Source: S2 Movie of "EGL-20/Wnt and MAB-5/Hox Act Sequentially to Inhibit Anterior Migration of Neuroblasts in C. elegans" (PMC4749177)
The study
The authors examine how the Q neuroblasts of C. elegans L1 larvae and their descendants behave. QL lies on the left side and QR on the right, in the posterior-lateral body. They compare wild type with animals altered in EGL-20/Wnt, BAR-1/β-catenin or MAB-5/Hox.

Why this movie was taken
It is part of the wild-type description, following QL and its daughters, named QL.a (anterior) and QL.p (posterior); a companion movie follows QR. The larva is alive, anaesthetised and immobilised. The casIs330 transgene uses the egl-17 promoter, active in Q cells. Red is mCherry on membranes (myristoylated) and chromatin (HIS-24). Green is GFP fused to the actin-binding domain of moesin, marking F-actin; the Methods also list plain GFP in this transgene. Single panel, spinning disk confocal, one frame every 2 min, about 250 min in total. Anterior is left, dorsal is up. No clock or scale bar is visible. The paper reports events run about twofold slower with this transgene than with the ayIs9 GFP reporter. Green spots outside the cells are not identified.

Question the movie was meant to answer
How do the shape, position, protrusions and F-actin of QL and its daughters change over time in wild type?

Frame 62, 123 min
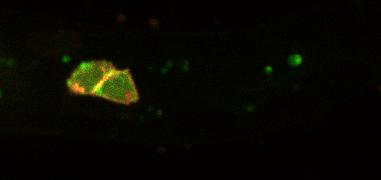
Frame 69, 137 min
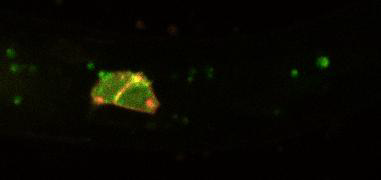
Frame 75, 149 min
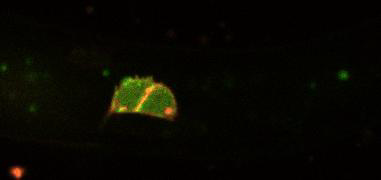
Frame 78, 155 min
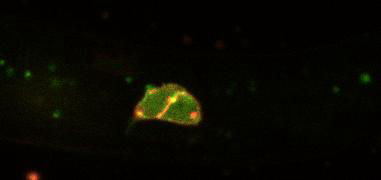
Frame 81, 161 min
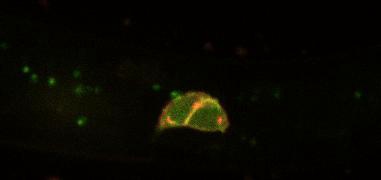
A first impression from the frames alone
A thin anterior process persists while QL.a travels the other way. The process is faint from 113 min, clear from 127 min and still visible at 250 min, lasting far longer than the short-lived spikes elsewhere. It keeps its anterior-ventral direction while QL.a moves posteriorly. At 206-234 min the pair is teardrop-shaped and the process looks continuous with the contact line, so either or both sisters might contribute. It could be a tether that limits or reverses migration, or residual anterior polarity (inference).

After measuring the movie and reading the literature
Migrating nerve-cell precursor keeps a thin rear process
In one worm larva, as one daughter of a left-side nerve-cell precursor slides backwards over its sister, a thin strand at its rear keeps pointing forwards and downwards for about two hours; what the strand does is untested.

What cannot be tested here comes first. Nobody cut the process, the sisters carry the same label, the tissue at the tip is unmarked, and this is the only QL movie. Function and cause are therefore open, and every statement below about QL.a rests on one animal.

The observation holds. A thin process at the anterior-ventral corner of QL.a measures at least 15 px in 61 of 63 frames from 124 to 250 min, against 5 of 24 frames in the earlier, rounded phase. The mirrored posterior corner gives 0 of 28 in frames 63-90. In frames 91-125 it gives 25 of 35 because granules crowd it; red alone with granules masked reduces that to 5 of 35, but then finds the process itself in only 28 of 63 frames. It is visible in both channels and joined to the cell.

Three corrections are needed. QL already has such a process before dividing, in 5 of 5 frames; whether the later one is the same structure is not shown, partly because frames 46-56 are poorly focused. Most on-screen travel is whole-larva drift. And the process turns from about 115 to 150 degrees, becoming more anterior.

The simplest reading is the rear process of a migrating cell. It lies opposite QL.a's posterior spread. QL had one after its own migration, and QR.p in the companion movie has a similar spike behind it, although that count is weak and lacks a mirrored control. Measured from a faint anterior cell, the tip stays within 3 px from frame 72 to 112 while the base moves 18 px and the cell pair 21 px posteriorly. Measured from a nearby granule, however, the tip drifts about 9 px anteriorly, and the two landmarks slide about 16 px against each other. The process also reaches full length at frames 57-66 with hardly any displacement, which favours active extension. So anchoring is likely, not shown. A tether that reverses migration has no support: the late fall-back of about 4 px is below landmark error. The base is on QL.a to about frame 99; afterwards either sister could own it.

The source paper pictures the process in Fig 3B but neither marks nor describes it; Fig 4 does not score it. Fig 7 marks anterior protrusions on QL.a in mab-5 mutants, which do migrate anteriorly. Later live imaging, PMC12533845, describes posterior lamellipodia and no rear process in the passages read. Older Q-cell imaging papers remain unread. The finding is sound but small: a familiar kind of structure, measured in one larva.

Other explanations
(1) Renewed or residual anterior exploratory protrusion, about 23%. For: flickers and extends at f57-66 with little displacement; anterior drift of the tip against G1; carries GFP. Against: it stays thin, unlike the QR.a lamellipodium in S1, and the tip is static against the faint cell. Needs mutants or a polarity marker; not available as movies.
(2) Load-bearing tether that limits or reverses migration, about 5%. For: teardrop shape in line with the process at f104-118; centroid falls from 47 to 42.6 px at f117-125. Against: that 4 px is smaller than the landmark disagreement; the process lengthens while the pair advances. The needed test, cutting, cannot be run.
(3) Precocious neurite or contact-seeking process, about 7%. Against: the described PQR dendrite extends posteriorly and later.
(4) Another cell's process, focus or compression artefact, about 5%. Against: 61/63 frames, both channels, continuous with the corner and turning with it. For: red-only masked test finds it in just 28/63 frames, and focus affects f46-56.

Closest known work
Nearest: PMC4749177 (opened): same movie, process pictured in Fig 3B but undescribed; left as new is only the measured persistence and direction in this one animal. Next: PMC12533845 (opened by passages): live QL.a/QL.ap imaging, posterior lamellipodium then soma, posterior PQR dendrite; no rear process in passages read, and imaging starts after QL.a has passed QL.p. PMC13581211 (passages): same three-step scheme. PMC8006237 (passages) and PMC4528313 (passages): direction of initial Q protrusion. PMC6307821 (passages): QR time-lapse at 15 min. PMC11333045 (opened, no matching words). PMC6863396, PMC5498622, PMC5385055 (abstracts in search only): rear retraction and trailing processes in other migrating cells. The source's older Q-imaging references [30-33, 35] were not read, so absence from print is not claimed.

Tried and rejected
First ring detector crashed on the dim frames after printing two frames. The >=8 px criterion was replaced by >=15 px because it passed 24/24 taper frames. Unmasked posterior control fails at f91-125 (25/35) because of granules; a red, granule-masked version was run instead. Dorsal dots rejected for translation: they slide about 40 px against the cell between f10 and f22. The first faint-cell registration hit its search limit and was repeated with a wider search. G1 and the faint cell disagree by about 16 px, so neither is taken as fixed. Ownership at f110 unresolved. Tether reversing migration: unsupported.

